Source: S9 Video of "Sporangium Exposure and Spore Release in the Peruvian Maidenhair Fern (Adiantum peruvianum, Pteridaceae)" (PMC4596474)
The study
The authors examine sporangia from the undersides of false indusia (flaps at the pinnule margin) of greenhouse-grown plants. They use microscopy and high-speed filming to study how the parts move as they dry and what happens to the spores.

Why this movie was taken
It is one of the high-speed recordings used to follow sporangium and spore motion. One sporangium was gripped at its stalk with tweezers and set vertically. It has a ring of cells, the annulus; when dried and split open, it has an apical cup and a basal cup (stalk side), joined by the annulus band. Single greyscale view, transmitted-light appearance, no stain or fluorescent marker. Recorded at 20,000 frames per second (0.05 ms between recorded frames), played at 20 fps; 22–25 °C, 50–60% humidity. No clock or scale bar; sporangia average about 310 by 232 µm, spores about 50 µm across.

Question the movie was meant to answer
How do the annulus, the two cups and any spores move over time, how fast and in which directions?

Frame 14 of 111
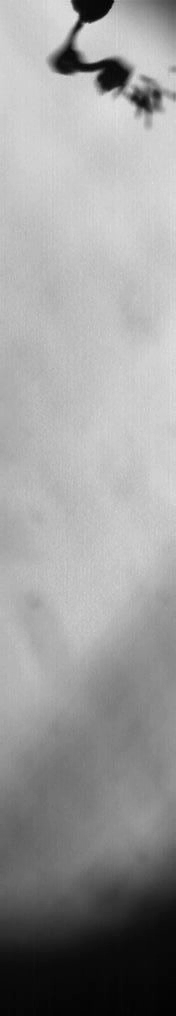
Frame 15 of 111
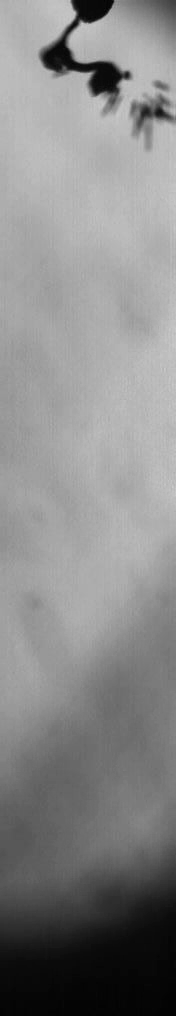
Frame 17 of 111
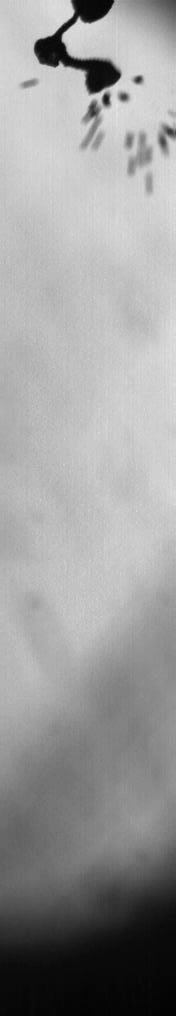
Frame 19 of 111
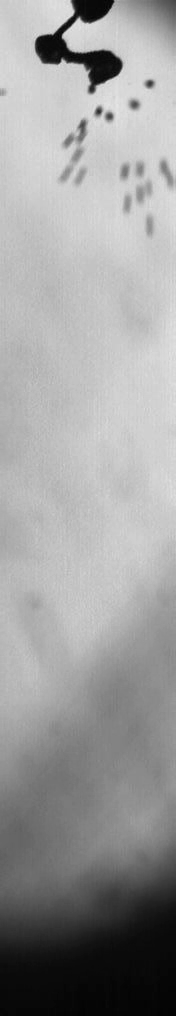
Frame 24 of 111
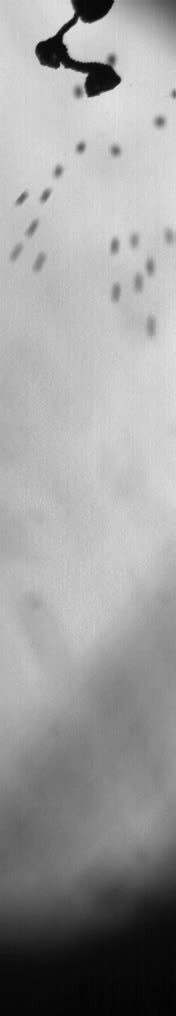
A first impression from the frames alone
The second release looks like one short burst into a wide fan, not a gradual shedding. Seen, by rough eye tracking on the contact sheets: the oblique spores differ about twofold in speed, yet most trace back to the apical cup at about frames 13-14.5. Two slow stragglers on the other side of the fan, earlier read as released after the cup had lost its momentum, also trace to the cup near frame 14. The leading main-group spores trace back to about frames 12-13. Inference: there may be two short bursts about 0.05-0.1 ms apart, and the second coincides with arrest of the cup. Within it, speed and direction would be set by where each spore sat in a rotating, braking cup rather than by when it left. Distance then sorts with speed without staggered release. This differs from the notes' staggered reading and would turn one stop into a broad dispersal fan.

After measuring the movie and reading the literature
Fern cup's oblique spray rides the swinging cup
In one fern spore capsule, four of six tracked spores in a sideways spray moved with the swinging cup and flew on as it slowed, while two slow spores that made the spray look like a wide fan most likely came from the other cup.

What cannot be settled comes first. The spores leave a black silhouette filmed from one side, so the moment they part from the cup is not seen, and a release time as early as frame 11, close to the main launch, is not excluded. All positive evidence is from one sporangium; by eye, none of five other movies shows the same spray.

A fern sporangium is usually described as a catapult: the apical cup snaps forward and throws its spores, and recoil shakes others out. The first reader proposed a second, single short burst from the apical cup, set off by its arrest, which opens into a wide fan.

I tracked the spores and extrapolated them back with drag. The main downward group converges on the apical cup at frame 10.5, earlier than the reader put it. Streaks leave the basal cup to the right in frames 11-13. Six tracked spores then form an oblique spray, visible below the apical cup from frame 14-15. At least one rim spore drifts off by frame 23, so some late shedding does occur.

The oblique spray is short. Speeds differ 2.3-fold but exit times scatter by 0.39 frame and do not sort with speed; release over three or more frames would rarely look like this, although two frames would.

Does it come from the moving cup? For four of six spores, position and velocity agree with the cup over frames 11-13; none of seven main-group and neither of two right-hand spores agree. Two of the six do not: they are slower and project nearer the annulus. No spore matches the cup's velocity at frames 13-14, so they parted as its downward motion began to fall, before it stopped at frames 15-16. Inertia is the simplest reading, but the cause is inferred. The chief rival is one launch in two directions, with the cup travelling alongside and hiding the second group.

The wide fan fails. The six spores span 13°. Two slow spores on the right travel opposite to the apical cup, and one coincides with an isolated spot beside the basal cup two frames earlier. The joint test on three such spores was not significant, so only that one is well placed. Control of velocity by position in a rotating cup has weak support.

The paper already reports recoil, bouncing and irregular scatter, and Fig 7D shows this spray unlabelled. What is left is a modest refinement. Two views at 100,000 fps would decide it.

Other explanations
1. One launch, two directions (about 20%): the oblique spores left near frame 11 with the main group and the cup merely travelled alongside and hid them. For: velocity match ends by frame 13, bootstrap reaches 11.1. Against: their positions converge best near frame 13.5, not 11 (rms 8.5 versus 12.9 px).
2. Staggered release over 3 or more frames (about 8%). For: late rim spores; the slower two may have left a slower cup. Against: SD 0.39 frame, simulated chance 1-6%.
3. Basal spores caught or batted by the apical cup (about 8%). For: basal streaks cross its path in frames 11-13. Against: 4 of 6 project onto the cup before it reaches them; weaker for tracks 2 and 5.
4. All nine, right-hand included, in one apical burst (about 3%): 2 of 9 move opposite to the cup.
5. Artefact (about 1%): brightness dip at frames 15-16 normalised; motion continuous.

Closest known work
PMC4596474 (opened, source): same movie; catapult, recoil and bouncing shed spores from both cups. Left as new: the oblique spray measured and compared with apical-cup motion, and the likely basal origin of the right-hand spores.
PMC9039801 (opened, passages): review citing the three-stage fern catapult with a built-in annulus brake (Polypodium); no second spray in the passages read.
PMC4959704 (opened, passages): shooting-mechanism review, tabulates A. peruvianum 2.4 ± 1 m/s (5.0 peak); describes a single annulus snap, no second spray in the passages read.
The primary Noblin 2012 and Llorens 2016 papers were not found in the search and not read.

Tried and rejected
A convergence fit to all nine spores gives t0 14.0 but mixes two sources. Mean-path agreement of spray and cup was too generous: the per-spore test supports 4 of 6, not all. My earlier claim that release coincides with the cup's stop is withdrawn: velocities match frames 11-13, not 13-14. Joint spot test for tracks 0, 1, 9 not significant (P=0.24). Rigid rotation weak. Loose-threshold cup centroids were contaminated by spores. Tracks 16, 18, 19, 20 include cup edges or background specks and were not used for speeds.

